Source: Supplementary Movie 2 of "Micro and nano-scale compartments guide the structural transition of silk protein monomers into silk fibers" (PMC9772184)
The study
The authors dissect silk glands from fifth-instar Bombyx mori larvae and use light, electron and atomic force microscopy, infrared spectroscopy and mechanical tests to compare the forms that the silk protein fibroin takes between its secretion in the gland and the spun fibre.

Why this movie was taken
It is part of the basic description of fibroin assemblies by light microscopy. Fibroin can gather into micrometre-scale spheres, which the paper calls microcompartments. This is described as a zoomed-in companion to Supplementary Movie 1. It is a single greyscale transmitted-light view, with no fluorescent marker described and no genetic change or drug treatment. The methods give a 20x/0.5 objective, a Ph2 filter, and 10 ms exposure (100 frames per second) for movies; the file has 119 frames. Playback speed relative to real time is unsure, as is whether the view is inside a gland or of extracted material, and whether it is bright field or phase contrast. No clock, scale bar or labels are visible.

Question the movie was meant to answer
What do fibroin assemblies look like at this scale, and what, if anything, changes in or around them during the recording?

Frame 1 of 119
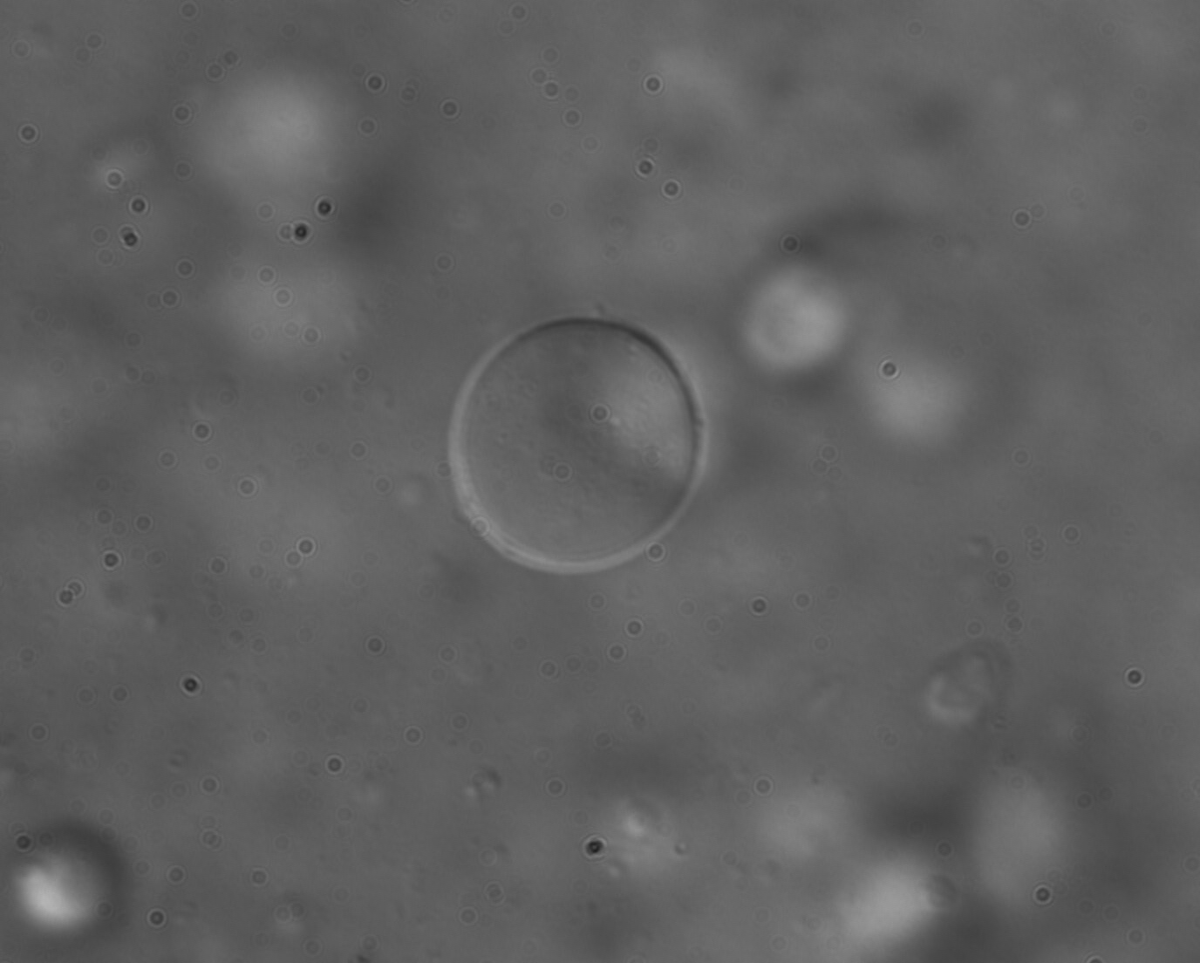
Fibroin is held here in rounded assemblies, and a large, nearly circular one is in focus, probably one of the paper's microcompartments. Other work shows that posterior silk gland cells secrete fibroin, mainly heavy chains disulfide-linked to light chains with the glycoprotein P25. The middle gland stores it as a concentrated, mostly unordered solution and adds sericin. Toward the spinneret, acidification, ion changes, water loss and shear drive it into β-sheet fibre. Packing the protein into compartments probably helps keep it soluble and flowable until then; in related work they range from 20 nm to 200 µm (PMC10324394).

The smooth round outline suggests that interfacial tension or an elastic shell sets the shape, with no sign of stretching into fibre. The rim is dark on one side and bright on the opposite side, so contrast probably reports gradients of refractive index. The interior grey, close to that of the surroundings, therefore does not tell its protein concentration, and the rim could be a protein-rich shell or just the edge of a droplet. Faint granularity inside fits native compartments, which look granular in the same related work. The brighter patch within may be a second body at another depth. Blurred bodies nearby are probably further assemblies out of focus, which would make this a three-dimensional suspension; the tiny sharp rings are probably dust on the optics, not vesicles. The recording can test whether the assemblies drift, deform, fuse or stay stable.

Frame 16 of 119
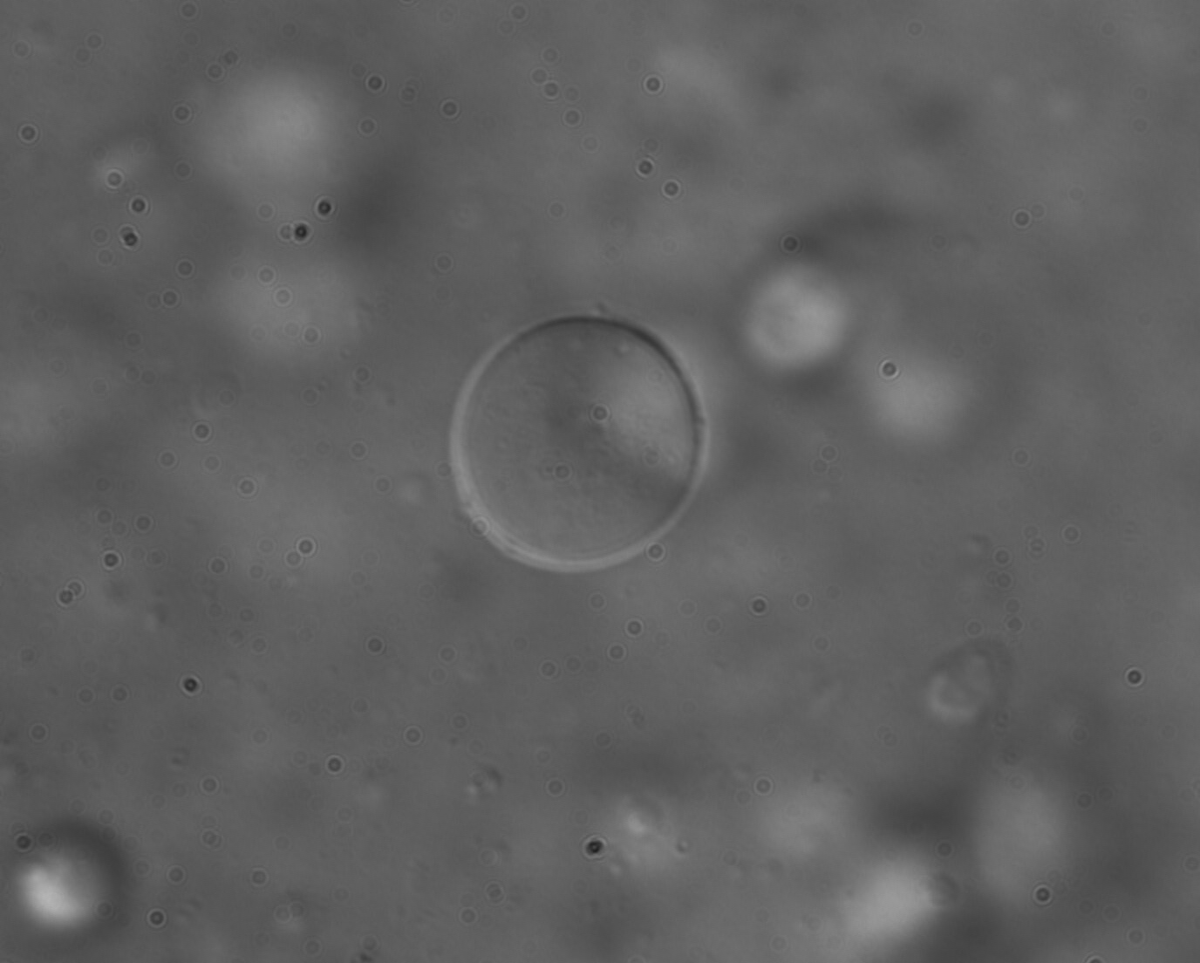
The large fibroin assembly holds its shape while its contents appear to rearrange. Its rim stays smooth and circular with no measurable change in diameter, and neighbouring bodies neither approach nor fuse with it. Inside, the faint granules shift: a bright speck near the centre at the start is gone from that spot, and others stand out near the upper rim and in the brighter patch. They show no common direction, so the likely cause is thermal jostling of small particles, probably protein clusters, moving in and out of focus. Particles in fluid layers above or below the sphere could give a similar picture.

If the granules are inside, the interior is fluid rather than a set gel, and probably less viscous than concentrated stored silk, which would favour a shell or interface enclosing mobile contents. The sharp rings mostly stay fixed, supporting dust on the optics. At 100 frames per second, this interval would last only about 0.15 s, too short to judge long-term stability.

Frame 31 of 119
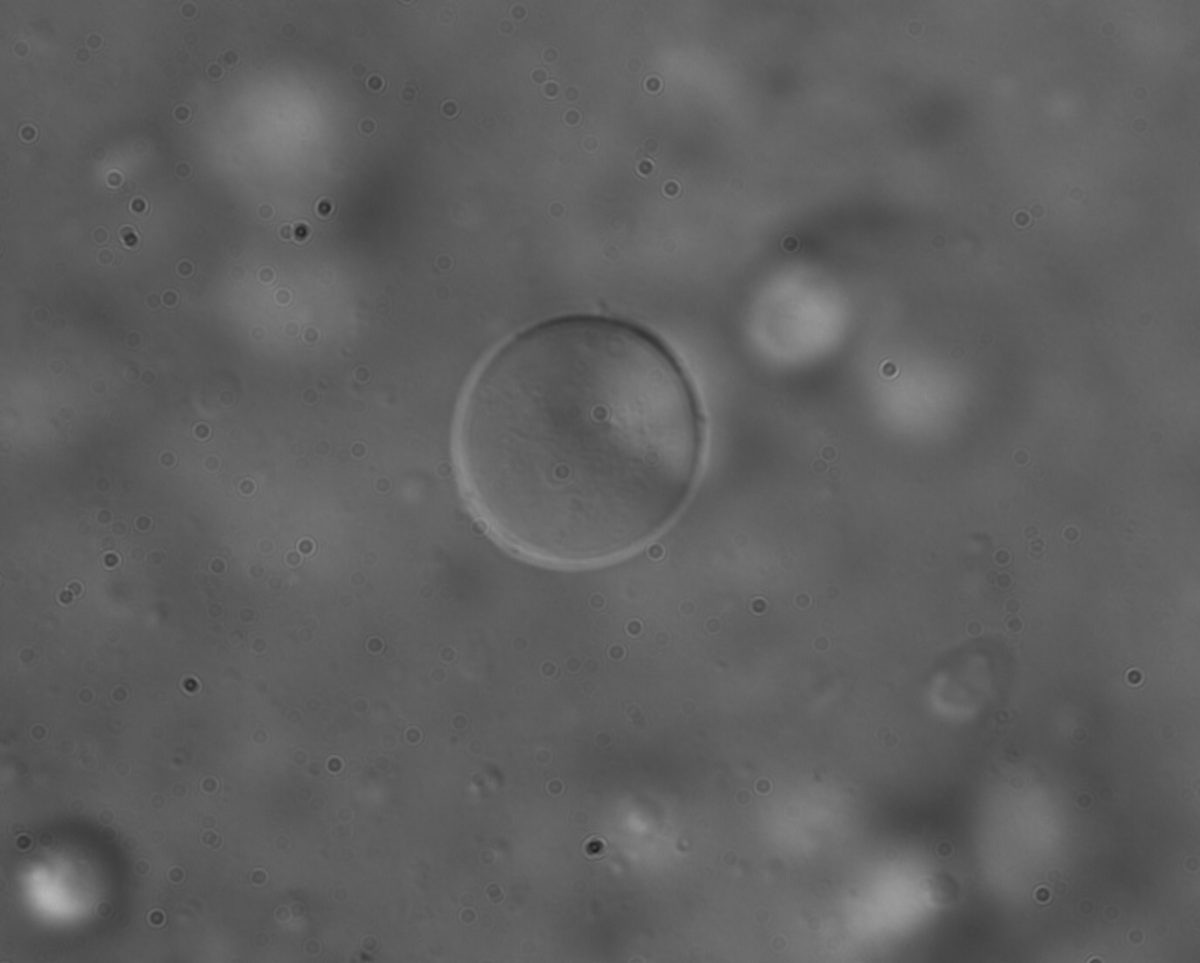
The fibroin assembly stays a stable, round container while its contents keep stirring. Most granules reshuffle within a few frames and without a shared direction, as Brownian motion would produce. One larger granule is different: it sits just beneath the upper rim through the whole interval and can be followed from frame to frame, wandering a little and shifting from a bright bead to a ring as it moves through focus.

The shimmer stops at the assembly's outline and fades toward its rim, while the medium just outside shows almost none. That argues against particles drifting in layers above or below. With the rim in focus, the focal plane probably lies near the widest part of the sphere, well away from its upper and lower surfaces, so the granules are most likely inside.

Small bumps on the upper and right rim keep their positions, so the boundary is neither visibly rotating nor flowing. These are probably bits of material stuck to it, which would fit a surface stiffer or more viscous than the contents, but an undisturbed droplet could look the same. No assembly fuses, swells or bursts.

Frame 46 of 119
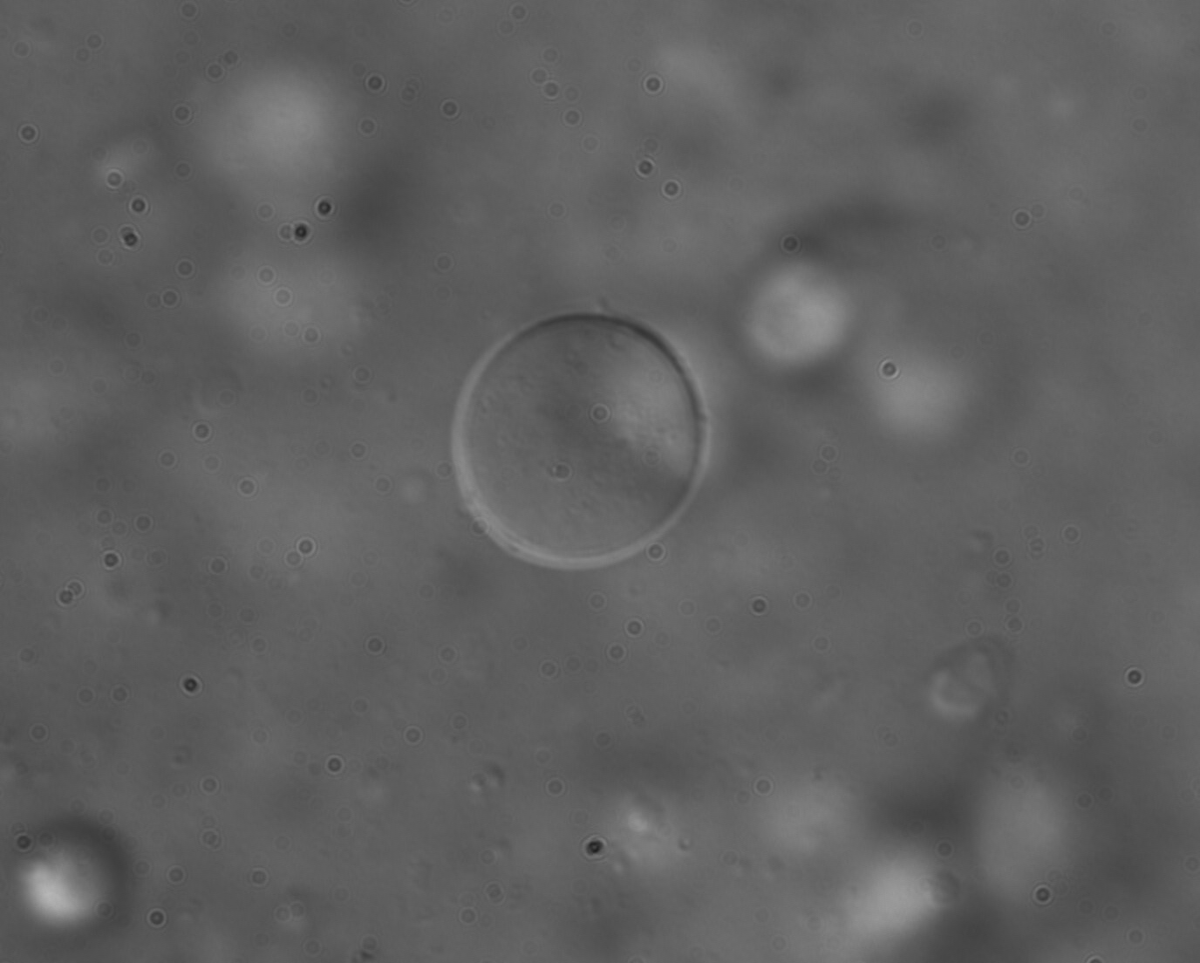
The fibroin assembly remains in the same state, with mobile granules inside a boundary that keeps its shape. The larger granule beneath the upper rim is still there, wandering beside the boundary without sticking at one point. Fainter specks in the lower half appear, shift or fade between neighbouring frames, including one that now stands beside a fixed dust ring. They neither collect at one side nor clump, so there is no sign of settling, aggregation or gelling.

The brighter patch keeps its outline while the specks change across it. The contents are therefore not visibly circulating as a whole, and the patch is probably a separate out-of-focus body or an optical effect of the sphere.

The sphere and its neighbours do move, but together: since the start they have shifted in one direction by about 2% of the sphere's diameter, while the dust rings stay fixed. Bulk flow of the medium or stage drift would do this. Beyond it no body visibly moves on its own, which does not show a stiff medium. Diffusion slows as size increases, so in the same thin fluid small granules would jitter while large spheres would hardly move in a fraction of a second, if playback is near real time.

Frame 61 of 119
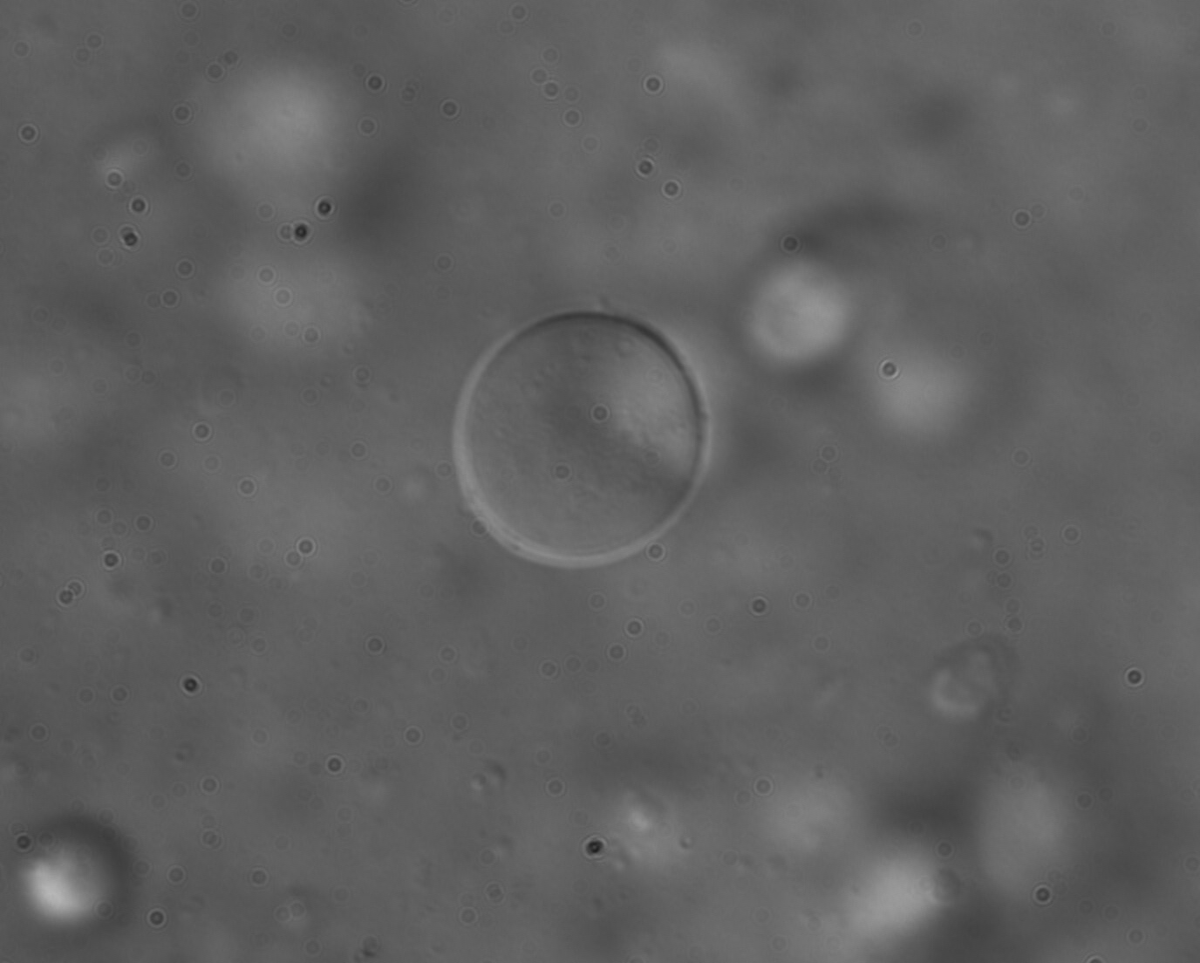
The fibroin assembly still encloses moving granules within an unchanged boundary, and it neither swells nor fuses with a neighbour. The granule beside the fixed dust ring stays for about a dozen frames, shifting around and partly under the ring, and then fades, leaving the ring alone. Others come and go in the brighter patch. The larger granule beneath the upper rim is present throughout and can be followed from frame to frame. Its mean squared displacement grows roughly in proportion to elapsed time, the signature of free diffusion rather than of a granule tied to one spot on the surface.

The fading also tests the timing. At 100 frames per second, a dozen frames would take roughly 0.12 s, when a half-micrometre particle in water would typically diffuse about 0.45 µm along one axis. Diffusion out of a focal depth of one or two micrometres seems plausible in that time only if the granule was already near its edge, was very small, or if the frames are spaced more widely than 10 ms. The motion supports fluid surroundings for the granules, but without a scale or a sure frame interval it cannot yet give a viscosity.

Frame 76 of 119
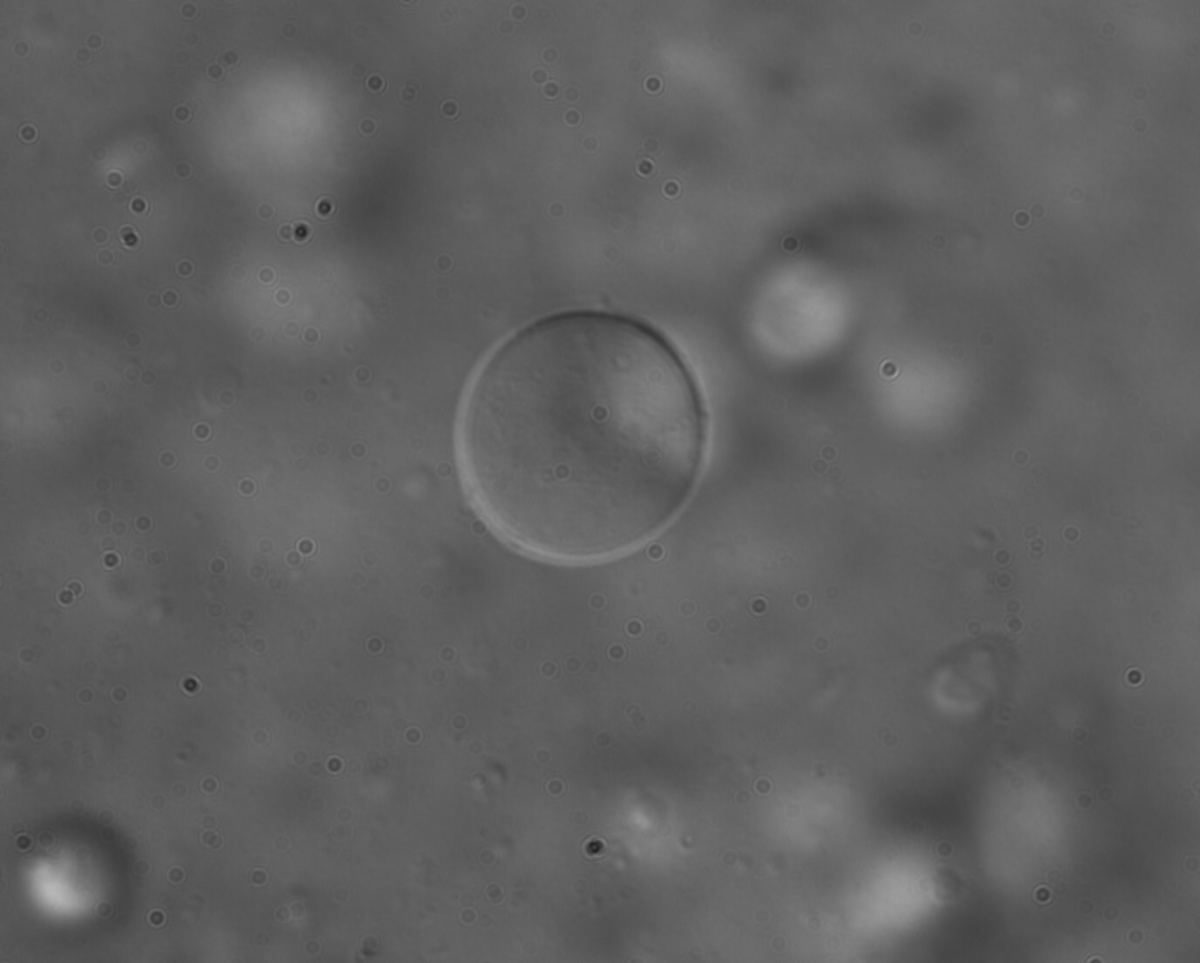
The fibroin assembly keeps its mobile contents inside an unchanged boundary, and one granule now visibly travels through them. The larger granule beneath the upper rim, followed without a break, moves inward to the upper edge of the brighter patch and turns from a bead into a clear ring as its focus changes. Its distance from the boundary grows from about 9% to 14% of the assembly's diameter. A granule fixed in a shell could not do this, so it is probably suspended in the lumen. The fainter specks around it reshuffle within a few frames, probably because they are smaller and leave focus sooner.

Early in the interval a faint granule again stands beside the fixed dust ring in the lower half, and it is still there in the current frame. Whether it has returned or is a different one, its reappearance shows that a speck fading from view need not have dissolved or left the assembly; moving in and out of the focal plane is enough.

No granule can be seen crossing the rim, which fits a closed compartment, but such faint particles could be missed at that high-contrast edge. Nothing suggests growth, gelling or fibre formation.

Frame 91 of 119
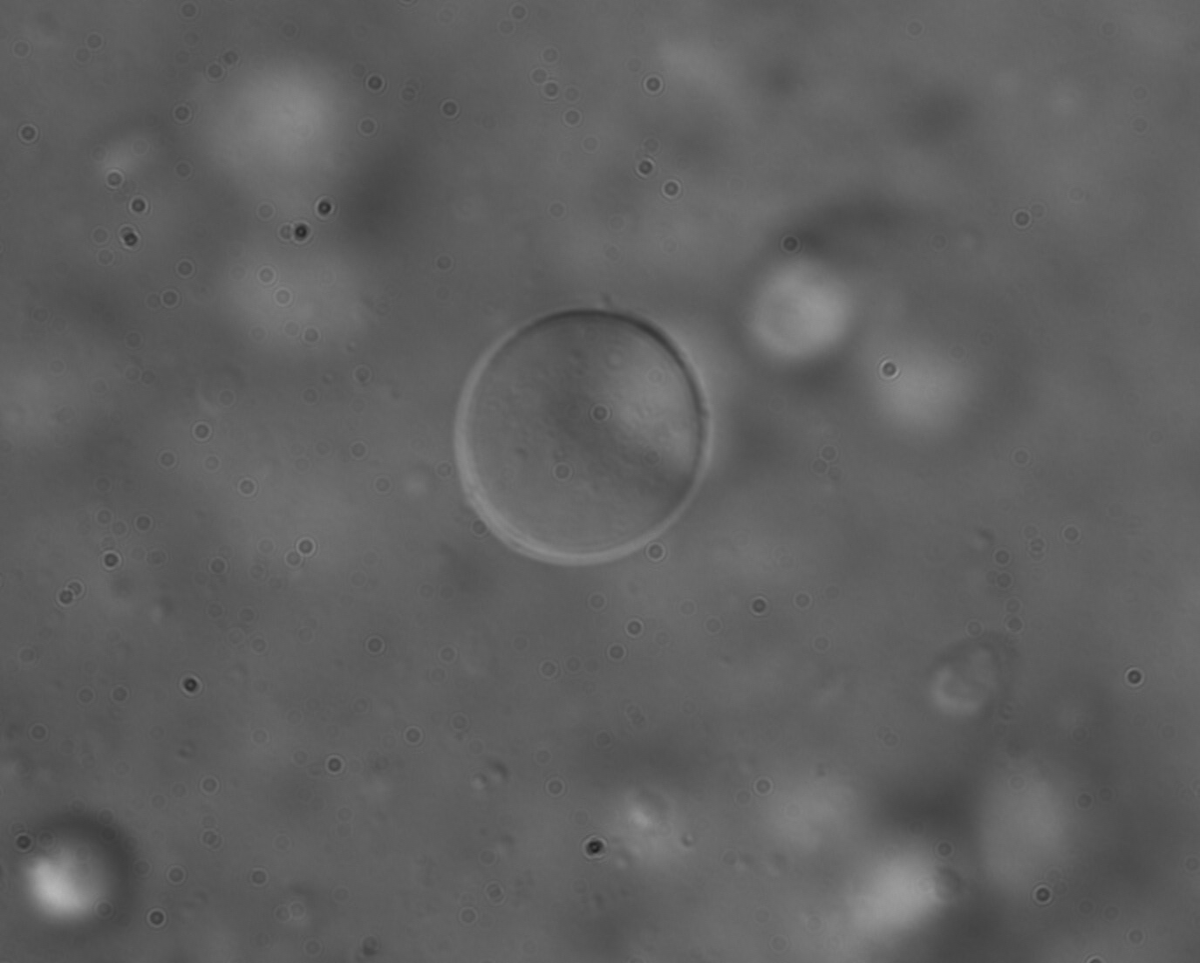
The fibroin assembly is still in the same steady state, with granules moving inside a boundary of unchanged size. The ring-like granule at the upper edge of the brighter patch persists through the interval. It wanders a little farther from the boundary, to about 16% of the assembly's diameter, and its sharpness rises and falls, so it moves in depth as well as sideways. This fits a particle diffusing freely in the lumen, with no sign that it is held at the surface. The granule beside the lower dust ring also stays close by for most of the interval, repeatedly sharpening and blurring, and by the current frame it has probably shifted to the other side of the ring.

Fainter specks come and go through both the left half and the brighter patch, so mobility is not limited to one pocket. This fits a broadly fluid interior. The steady diameter gives no sign of net water uptake or loss, within what is probably a very short recording.

